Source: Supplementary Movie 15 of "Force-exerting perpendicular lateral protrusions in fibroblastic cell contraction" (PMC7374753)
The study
The authors culture cells on networks of suspended, fibronectin-coated polystyrene fibres that mimic aligned extracellular matrix. The thin fibres (about 250 nm in diameter, 8-10 µm apart in the standard design) can bend, so their deflection can be used to estimate cell forces. The authors film how cells extend protrusions and interact with fibres.

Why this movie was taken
It follows one cell listed as attached to four parallel fibres at the start. The cell type is not stated for this movie; the methods describe human mesenchymal stem cells. No treatment is stated. Single panel, transmitted-light (phase) time-lapse without fluorescent markers; the thin horizontal dark lines are the fibres. Any arrows were added by the authors. The printed clock (hours:minutes:seconds) runs from 00:00:00 to 02:12:00; the frame interval is not stated for this movie. Scale bar 50 µm.

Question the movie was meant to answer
How do the cell's shape, its lateral edges and its contact with the surrounding parallel fibres change over time, if at all, and do the fibres move?

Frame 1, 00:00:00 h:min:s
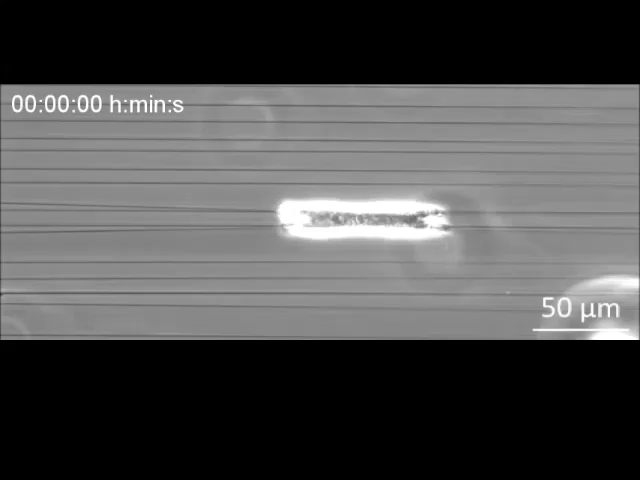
The cell hangs across a row of fibronectin-coated fibres, with open medium between them, so it can adhere only along those lines. On such substrates, integrin adhesions typically gather near the cell's ends, and actomyosin bundles running between them keep the cell under tension, while actin-driven protrusions probe for new attachments. Because the thin fibres bend, they also act as force gauges. The movie asks whether this cell stays confined to its four fibres or reaches sideways for others, and whether the fibres move when it does.

At the start the cell is fully elongated along the fibres, roughly 85-90 µm long, with a granular, organelle-filled body and blunt ends. Its strong phase halo suggests a thick, compact body and hides the exact membrane edge. The cell is probably already contracting inward: beside one end, four fibres run in as two pairs, the outer fibre of each converging on its inner partner, so only two main lines appear to enter the body. The nearest fibres on either flank remain nearly straight, separated from the cell by open gaps, and no lateral protrusion is visible. A single frame cannot show whether this tension is steady or building, nor exclude fibres that were already close together.

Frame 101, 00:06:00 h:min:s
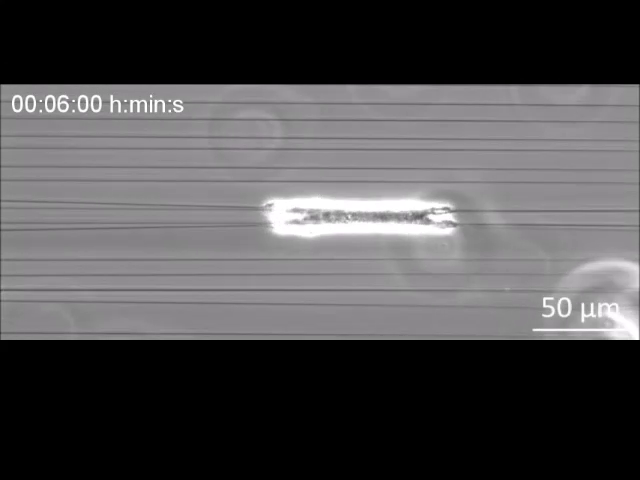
The cell is lengthening along its fibres at both ends rather than reaching sideways. It grows from about 90 to 100 µm, mostly after the first three minutes. The end where the converging fibre pairs are clearest advances farther, by roughly 7 µm, against about 3 µm at the other. Both ends also change from blunt to forked, with short granular tips following the two fibre lines and a cleft between them. This fits actin polymerisation pushing the membrane along the fibres while new integrin adhesions hold the gains, the cleft lying where there is nothing to grip. Neither actin nor adhesions are labelled, so that mechanism is inferred, and passive spreading of a relaxing cell could contribute.

The flanks stay smooth and no neighbouring fibre is contacted. The held fibres already draw together slightly, the gap between the inner fibres narrowing by about 0.3-0.4 µm at both sides of the field, whereas the spacing of unheld fibres on one flank holds within 0.1 µm. Inward pull therefore seems to be spreading or building as the cell lengthens. Most fibres shift together as the field drifts, but two beyond the opposite flank move about 0.5 µm more without touching this cell, so something else displaces those.

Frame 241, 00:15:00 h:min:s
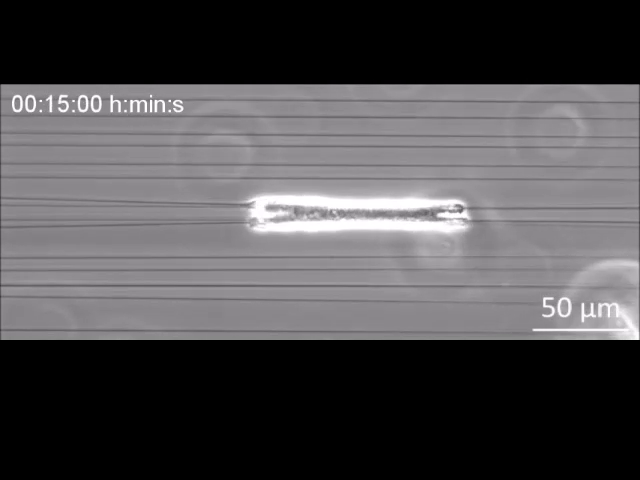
The cell keeps spreading along the fibres it already holds, now almost equally at both ends. It grows from about 100 to 116 µm, gaining roughly 8 µm at the end with the converging fibre pairs and 7 µm at the other. Its advance is fairly steady after a slower first minute or two, so the earlier bias toward one end has faded. Fine, ragged tips on the two fibre lines keep changing shape as that end creeps outward, as expected if actin-driven extensions repeatedly form and retract while adhesions keep part of each gain.

The body narrows slightly as it lengthens, and its flanks become gently concave between wider ends. This fits a roughly fixed volume being stretched out, probably with cortical tension drawing in the unsupported edges between end adhesions, though the halo hides the true outline. The held fibres come a further 0.2-0.3 µm closer together outside the cell. In other cells spreading on such fibres, contractile inward deflection of this kind is used to estimate force (PMC9443471), so elongation here probably goes with a slowly spreading inward pull. Still no lateral protrusion reaches a neighbouring fibre.

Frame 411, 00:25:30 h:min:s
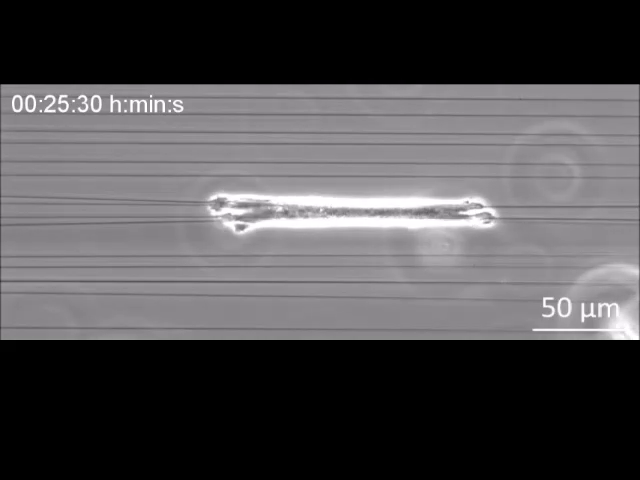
The cell's spreading along its fibres has roughly doubled in pace, and both its ends now start to probe sideways. It grows from about 116 to 150 µm, gaining some 20 µm at the end with the converging fibre pairs and 14 µm at the other, so the lead of that end returns. That end splits into two arms, one per fibre line, with a deepening cleft between them. Each arm probably builds its own actin front and adhesions, while the narrowing body is drawn out between the ends.

The first lateral protrusions arise near the tips rather than along the smooth mid-flanks. A small bump at the leading end shows at 19:30 and is gone by 21:00. At the same time a thin, curved spike stands on the same flank at the opposite end, and short spikes appear there again at 22:30 and 24:00. A speck on the leading end's other flank at 24:00 becomes a blunt knob by 25:30, still well short of the neighbouring fibre. This suggests local actin-driven probing, though a bleb is possible for the knob. The held fibres draw together by a further 0.3-0.5 µm, so the cell is tugging on what it holds while it probes.

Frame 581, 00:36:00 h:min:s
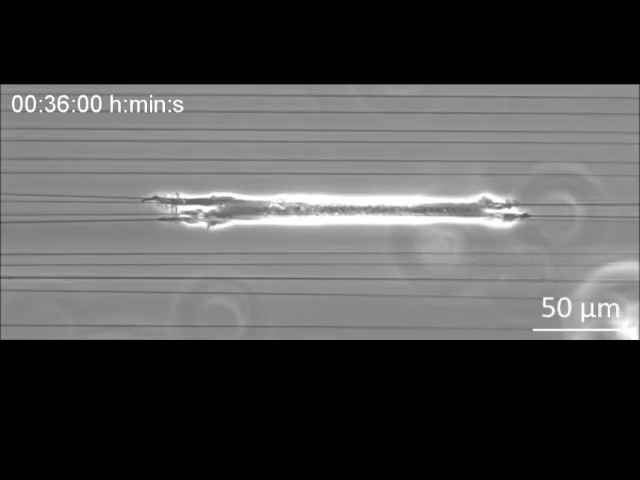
The cell is now elongating fastest so far along the fibres it holds, while its sideways probes form and collapse without gaining a hold. It grows from about 150 to 200 µm, some 34 µm of it at the end with the converging pairs and 17 µm at the other. Both ends speed up after about 31:30 and taper into thin points on the fibre lines. Behind the faster end lies a smooth, granule-poor zone, probably thin new cytoplasm that organelles have not yet filled.

Probing switches between flanks near that end: the earlier knob is gone by 27:00, when a lobe stands on the opposite flank. A spike and then a broad bulge follow on the first flank from 30:00, and another lobe opposite at 33:00. Fine threads beside one arm at 36:00 resemble filopodia. The ruffled, spiky shapes favour actin-driven protrusions over blebs. None reaches a neighbouring fibre, so probably no outside adhesion stabilises them. The neighbouring fibre on the flank with the 33:00 lobe stays straight, while the held fibres come another 0.2-0.4 µm closer together, so the pull acts only where the cell is attached.

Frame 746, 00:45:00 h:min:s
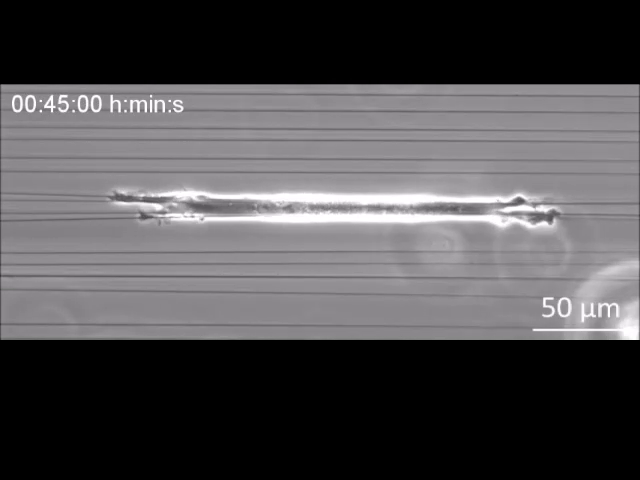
The cell keeps extending along its held fibres, somewhat more slowly than before, and its two ends take turns leading. Counting the thin tips, it grows from about 200 to 233 µm. The end without the clearest fibre convergence gains roughly 11 µm by 40:30, then only 4 µm. The opposite end starts more slowly, then gains about 10 µm in the second half. Its two arms also diverge, one finishing about 16 µm ahead, so each tip probably runs its own cycle of actin protrusion and adhesion. Smooth, granule-poor cytoplasm now lies behind both ends as the body thins, suggesting organelles lag the advancing edges.

Probing continues at both ends. A spike on the leading arm at 37:30 gives way to a ruffled lobe slightly farther back, perhaps carried by rearward actin flow. Another spike at 43:30 collapses by 45:00, while the other end raises lobes on both flanks. None reaches a neighbouring fibre. The held fibres draw in by a further 0.3-0.5 µm at the field edges, so the pull on them keeps growing or spreading outward with the tips.

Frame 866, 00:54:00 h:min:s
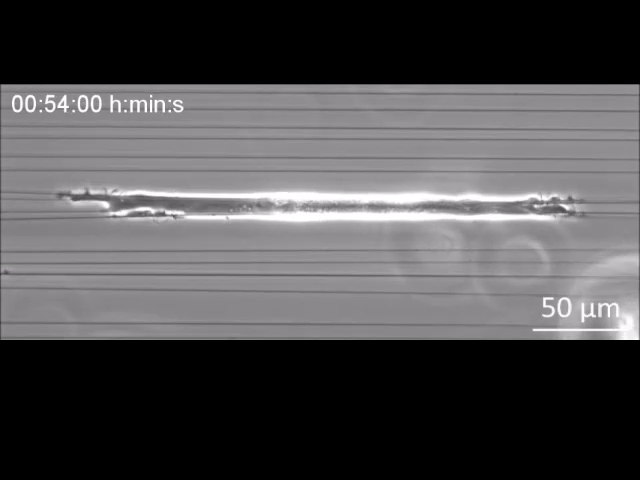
The cell continues to elongate at a slightly faster pace, and the end with the converging fibre pairs leads again. The cell grows from about 233 to 274 µm, some 27 µm of it at that end and 14 µm at the other, which advances in smaller, uneven steps. At the faster end, the leading arm widens its lead from about 16 to 26 µm, while a smooth, granule-poor stretch lengthens behind it. This supports independently protruding arms, with organelles following more slowly.

At the opposite end, the lagging arm draws level by about 51:00 as the lobes on both flanks flatten. Their cytoplasm may have been redirected along the fibres. Fine threads appear between these tips, possibly filopodia crossing the cleft.

Sideways probing remains transient: a bulge near the faster end at 49:30 subsides by 54:00, when short spikes line both ends. None reaches a neighbouring fibre. The held fibres are still being gathered inward: just outside the opposite end, the gap between the two main lines has shrunk from about 7.5 µm at the start to 5.4 µm, while unheld neighbours on the flank above them keep their spacing. This points to sustained contraction across the cell, probably by actomyosin.

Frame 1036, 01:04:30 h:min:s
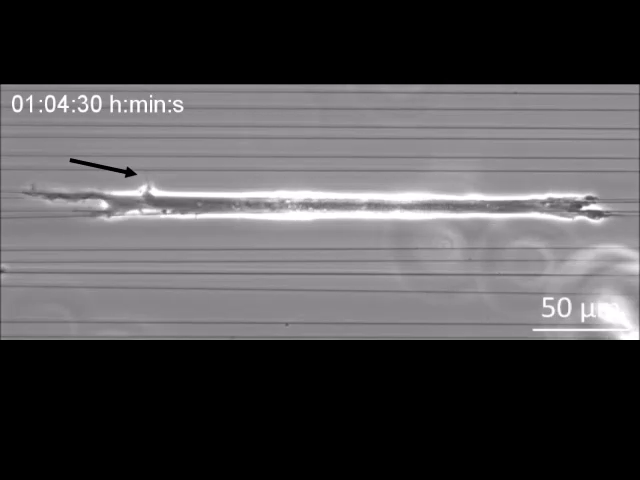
The cell now holds a sideways protrusion in one place for the first time, while still elongating along its fibres from about 274 to 305 µm. Near the end with the converging pairs, spikes and a hooked fold shift back past the cleft by 57:00. A pointed, broad-based protrusion stands there at 58:30, marked by the authors, and persists to 01:04:30. In elongated cells on fibres, such protrusions have been reported to arise from membrane ruffles, which fits this sequence. A hair-fine thread nearly spans the gap at 58:30, but the protrusion then looks shorter. Contact is uncertain, and the neighbouring fibre stays straight to within about 0.2 µm, so no pull is evident.

Probing also reaches the mid-flanks. Short threads come and go on the opposite flank from 55:30 to 58:30, and a slanted spike stands out at 01:00:00 about 55 µm from the main protrusion, toward the cell body, then vanishes.

The leading arm pauses until about 58:30, then gains some 19 µm as a thin, ragged extension; the lagging arm advances mainly before that. The opposite end creeps on by about 12 µm, with one arm taking the lead. Lateral probing and axial growth therefore proceed together, probably from separate actin fronts.

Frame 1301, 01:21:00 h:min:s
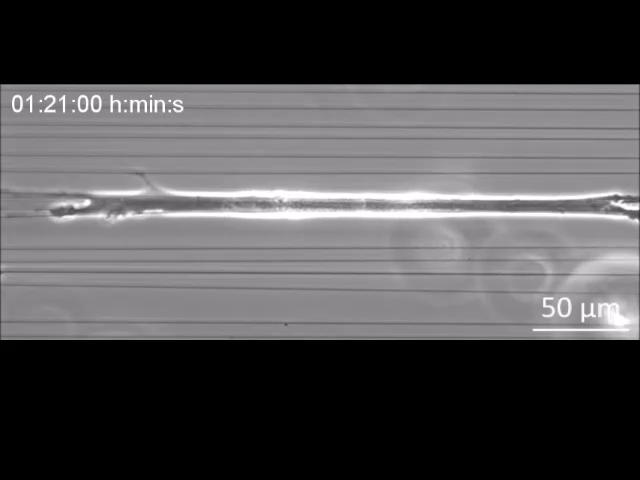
The cell now bridges sideways to a neighbouring fibre and is already pulling on it. The first protrusion sinks to a low stub by 01:12:00. At almost the same place a slanted thread rises by 01:15:00 and spans the roughly 10 µm gap from 01:16:30. By 01:21:00 it is darker, with a widened base, and its tip runs a few micrometres along the fibre. That fits a filopodium-like, actin-filled process whose tip has gripped fibronectin through new integrin adhesions, though neither is labelled.

The fibre starts to bend before that bridge is clear. It is about 0.3 µm closer to the cell at 01:09:00, 0.7 µm at 01:12:00 and 1.7 µm at 01:21:00, most along the stretch beside the cell near the bridge, while fibres farther out stay still. A thread too fine to resolve, perhaps left from the first protrusion, probably made contact earlier.

Meanwhile the leading axial tips at both ends leave the field by about 01:15:00, so total length cannot be followed. The lagging arm on the converging side stalls after 01:12:00 with a thick, ruffled tip, while threads and a fold at the opposite end come and go without holding. A small spike also appears briefly at mid-flank at 01:18:00, where another had stood at 01:00:00.

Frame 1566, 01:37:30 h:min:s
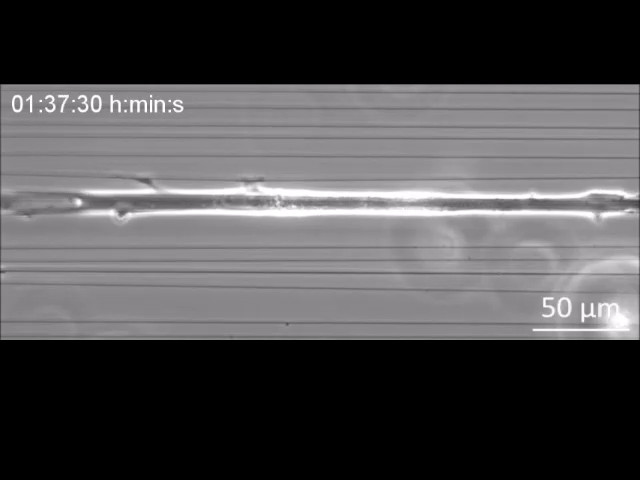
The cell adds a second lateral attachment, and its pull on the bridged fibre then strengthens sharply. The first bridge thickens into a tapered, broad-based arm while its tip spreads along the fibre. Until 01:31:30 the fibre bows slowly, by about 1.2 µm in ten minutes. A hair-fine thread spans the narrowed gap at mid-flank by 01:33:00, some 50 µm toward the cell body from the first bridge and at the site of earlier short-lived spikes. Two threads stand there at 01:34:30, when the authors mark it, and by 01:37:30 they have become a bridge with a foot about 14 µm long on the fibre. From about 01:31:30 the fibre moves three to four times faster and ends some 5 µm closer to the cell than when unattached, as more distant fibres hold position. This fits actomyosin tension acting through more integrin adhesions. The first bridge's pull may have eased the second landing by narrowing the gap.

At the opposite end, a thread seen at 01:25:30 on the other flank thickens, then shrinks to a stub, having crossed only about half of a wider gap. A ruffled lobe opposite the first bridge churns throughout but also catches nothing. Beside the first bridge, the stalled arm thins and advances again along its fibre.

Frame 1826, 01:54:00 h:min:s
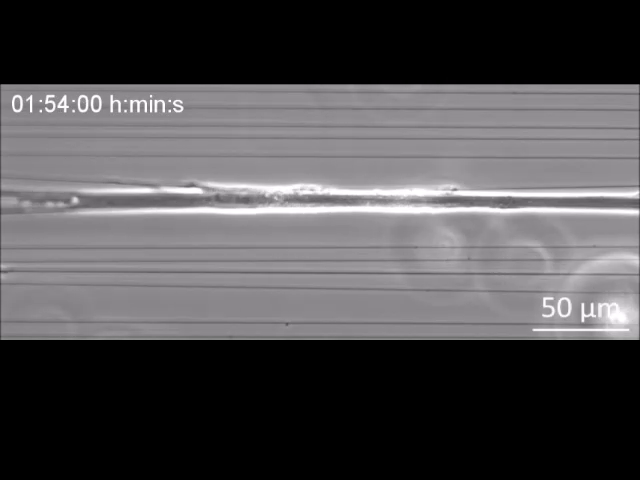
The cell is turning its second lateral bridge into a broad attachment and drawing the bridged fibre into its own flank. The bridge's foot splits into two fronts moving apart along the fibre, from about 13 µm across at 01:37:30 to 33 µm by 01:42:00 and some 60 µm by 01:51:00. Between them, granular cytoplasm replaces the sharp halo, so a thin sheet has probably filled the gap. This fits actin-driven spreading with new integrin adhesions at both fronts.

The fibre bends a further 3-5 µm toward the cell while distant fibres hold still, and the cell body itself shifts 1.5-2 µm toward the fibre. Both sides of the grip are yielding, so the fibres already held are being dragged sideways too. A separate attachment then forms about 60 µm beyond the last clear front: a hair-fine thread stands there at 01:51:00 and a dark foot lies on the fibre by 01:52:30, as the fibre beside it jumps closer by almost 1 µm. This favours a new thread landing over creep of the old front. By 01:54:00 the fibre lies against the flank from the second bridge to this site.

The first bridge shortens and flattens as the gap closes. The unattached stub and lobe on the opposite flank are gone by 01:48:00, consistent with adhesion stabilising protrusions.

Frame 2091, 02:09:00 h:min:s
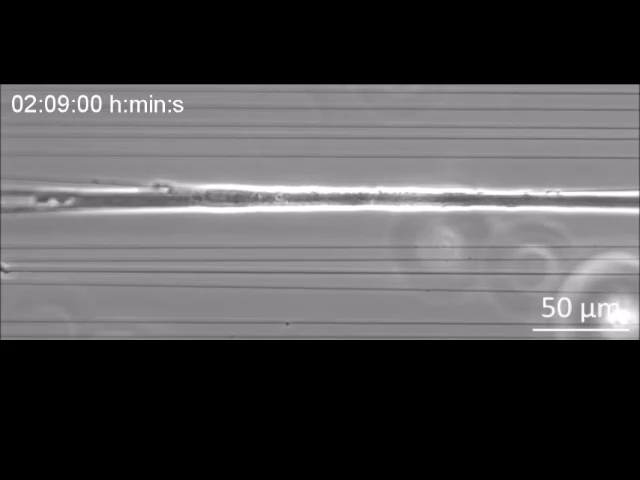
The cell is incorporating the captured fibre into a new flank, so it now holds at least one more fibre than at the start. The ragged, granular edge between the two fronts gives way to a smooth, continuous phase halo, as expected if cytoplasm has filled the gap and the fibre now supports the membrane edge.

Contact lengthens both ways. Toward the converging end, the second bridge's near front creeps almost 20 µm along the fibre, ruffling into an arched fold at 02:07:30, and closes most of the space to the base of the first bridge, so the two attachments are merging. On the far side the edge of the filled flank advances only 5-6 µm by 02:01:30. Well ahead of it, a dark foot is clear on the fibre by 02:00:00, nearly 50 µm away. By 02:03:00 more feet stand there, some joined to the cell by short threads, and the step in the flank behind them smooths out. The cell is thus probably gaining scattered contacts first and filling in between them.

Near the field edge on that side, the fibre moves about 2 µm closer to the cell while distant fibres stay still, so contraction is probably closing the remaining gap. The cell body shifts another 0.5-1 µm toward it. The opposite flank stays smooth and makes no new attachment.

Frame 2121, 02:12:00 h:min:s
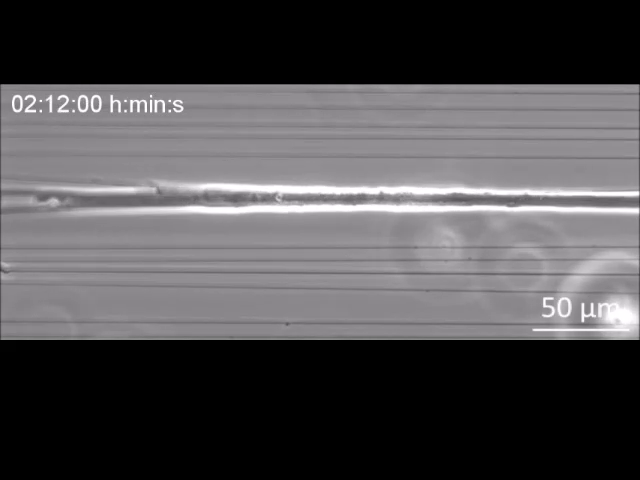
The cell is consolidating its hold on the captured fibre rather than reaching for another. The ruffled near front of the second bridge, now at the base of the first, collapses from a knob to a small remnant by 02:10:30, leaving a short, thin spike by 02:12:00, so the two bridges have practically joined. Farther along the flank, the specks on the fibre flatten into the halo. Actin-driven activity has probably quietened where adhesion is already established, though three minutes is too short to tell this from a pause.

The captured fibre shows no clear further movement, including near the field edge where a narrow gap remains. Cell pull and fibre stiffness may therefore be close to balance for now, with tension maintained rather than released. The opposite flank remains smooth and unattached.

Over the movie, the cell first elongated along its fibres while gathering them inward, then probed repeatedly, and added a lateral fibre only once protrusions made lasting contact and the fibre was drawn in.

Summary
This cell grips only fibronectin-coated fibres, so its shape reflects where its adhesions hold. At 00:00 it is about 90 µm long, and fibre pairs converging on one end suggest it already pulls inward. It then lengthens along its held fibres, to about 150 µm by 25:30, 274 µm by 54:00 and 305 µm by 01:04:30, while gathering those fibres closer together. Its ends fork into arms that advance unevenly, probably driven by actin and secured by integrins.

Lateral probes appear near both ends from 19:30 and collapse until one persists from 58:30 to 01:04:30. The neighbouring fibre begins to bend at about 01:09:00, before a clear thread spans the gap at 01:16:30. A second thread lands by 01:33:00, and the fibre then moves three to four times faster, probably under actomyosin tension, while the second bridge's foot spreads along it. By 01:54:00 the fibre lies against much of the flank, with the cell body shifting toward it too, and by 02:12:00 it supports a smooth new edge. Adhesion thus turned transient probing into lasting attachment.

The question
The movie answers this clearly for shape, edges and fibre movement, but only partly for fibre number and force. The cell changes from a short, blunt body (00:00) to a long, forked one (54:00), and its leading tips leave the field by about 01:15:00. Both flanks probe, but only one captures a neighbour, as 01:16:30, 01:37:30 and 02:12:00 show. That fibre moves roughly 8-10 µm toward the cell overall, while fibres beyond it stay nearly still. The original fibres move as well: outside one end their two main lines close from about 7.5 to 5.4 µm by 54:00, and the cell body later shifts about 3 µm toward the captured fibre. On the opposite flank, two fibres beyond the nearest shift 2-4 µm, mostly in the first 45 minutes and without contact, so something other than this cell moves them. Four fibres enter the converging end, as the authors list, and one is added, but the halo hides individual contacts. Deflection alone gives no calibrated force.

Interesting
First, the second bridge lands after the first has pulled the fibre almost 3 µm closer, and pull then quickens. One attachment may make later ones easier. The order is clear, the causation uncertain. Cutting the first bridge with a laser, or inhibiting myosin II, before the second forms would test this.

Second, the capturing flank faced a gap of roughly 10 µm, the failing flank about 15 µm. Reach may decide which probes survive, though cell polarity could also explain it. Confidence is moderate to low with one cell. Varying fibre spacing on the two sides, with equal coating, would separate these.

Third, separate contacts appear far ahead of the visible front, a fine thread at 01:51:00 with a foot on the fibre by 01:52:30, then more feet from about 02:00:00. Scattered threads probably attach first and the flank fills in between, although zipping as tension closes the gap could contribute. I am fairly sure of the pattern, less of the mechanism. Fast imaging of labelled membrane, actin and paxillin could distinguish them.

